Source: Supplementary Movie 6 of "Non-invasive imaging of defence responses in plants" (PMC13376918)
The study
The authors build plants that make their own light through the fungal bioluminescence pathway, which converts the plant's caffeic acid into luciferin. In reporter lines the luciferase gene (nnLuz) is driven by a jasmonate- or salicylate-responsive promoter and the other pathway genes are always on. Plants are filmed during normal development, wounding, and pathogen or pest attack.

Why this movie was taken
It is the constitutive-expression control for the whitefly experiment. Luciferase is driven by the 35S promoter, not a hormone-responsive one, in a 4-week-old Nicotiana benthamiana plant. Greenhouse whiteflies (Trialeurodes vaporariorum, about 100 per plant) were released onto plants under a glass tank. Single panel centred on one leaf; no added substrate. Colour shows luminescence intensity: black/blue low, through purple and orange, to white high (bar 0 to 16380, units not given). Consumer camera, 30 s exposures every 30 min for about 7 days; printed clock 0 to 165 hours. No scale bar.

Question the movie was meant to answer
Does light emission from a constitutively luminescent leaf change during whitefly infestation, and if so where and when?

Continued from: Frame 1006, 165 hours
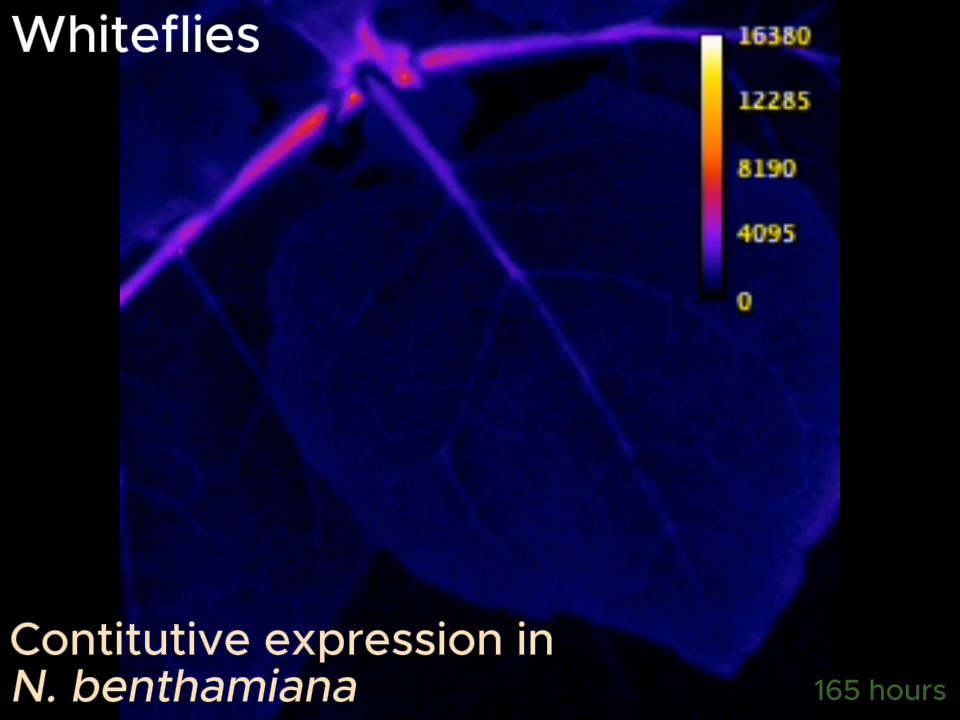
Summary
Every cell of this plant can make light by converting caffeic acid to luciferin, which 35S-driven nnLuz oxidises. Emission therefore reports substrate supply, enzyme, cofactors and oxygen, not hormone signalling directly. At 0 hours the apex, young leaves, petiole and midrib were brightest, the apex at the top of the scale. The focal blade rose by about a fifth to a peak near 15 hours, then fell nearly ninefold by 165 hours: to about 65 percent of its starting light at 63 hours, a third at 93 and a ninth at the end. The fall came in daily waves. Light peaked or paused near 15, 36, 64, 90, 113, 137 and 161 hours and fell fastest in between. The blade also enlarged a little, mostly before 70 hours, and moved daily; these movements were large until about 65 hours and slight afterwards, so posture explains little of the later loss. Other leaves, petioles and the apex faded too, by different amounts. Precursor shortage, falling luciferase, ageing, carbon limitation under the filming conditions and cumulative feeding stress are all possible causes.

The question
Yes, constitutive light changed, but the fall cannot be credited to whiteflies. It spans the whole focal blade, with veins and distal margin staying relatively brighter. In the paper's needle-wounded 35S plants without live whiteflies (Supplementary Movies 4 and 5), light falls over the same week in near-synchronous daily waves; in Movie 5 the leaf ends at about 16 percent of its start. The infested leaf fell earlier and further (by 63 hours the wounded leaves still kept nearly 90 percent), but it started brighter and was probably younger. Those plants were also wounded, so an added feeding effect cannot be separated. No new bright focus or spreading front appeared. Needle holes in Movie 5 gain clear bright rims by about 60 hours, so such a response would have been visible; the dark spots here, present from the start, gained none. Identifiable insects, the leaf underside and fine, brief events were not resolved. As a control, the movie shows that reporter-line signals need correction for a falling, rippling baseline.

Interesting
1. Organs lost light unequally: the older neighbour's petiole still glowed at 165 hours when blades were nearly dark. Petioles may keep more phenylpropanoid flux or luciferase, though thickness adds signal and overlap affects some stretches. Fairly sure of the pattern, unsure of the cause. Test: measure caffeic acid, luciferin and nnLuz protein by organ; feed luciferin.

2. The blade's gradient reversed: the base was at least as bright as the tip at 0 hours, roughly equal near 40, and about a third dimmer by 70. Projected length and width grew only about a tenth each, and had stopped by about 70 hours, so dilution by growth cannot explain the ninefold fall; regional changes in enzyme or precursor are likelier, with tilt contributing. Fairly sure of the reversal, unsure of the cause. Test: track regional growth alongside nnLuz and precursor levels on a flattened leaf.

3. Two daily processes overlap. Slow waves recur about every 24 hours; constitutively expressed luciferase is also rhythmic in duckweed (PMC12235419). In addition, light jumps up between single exposures near 64, 88, 112, 136 and 160 hours and drops near 80, 104, 128 and 152. Jumps fall at the same times in Movies 4 and 5, so an outside 16/8-hour switch is likely. Lighting is not stated; temperature acting on the enzymes, or afterglow from illuminated chlorophyll, could produce jumps. Sure of the timing, unsure of the cause. Test: film under constant light and temperature, with a plant lacking nnLuz beside it to show any afterglow.

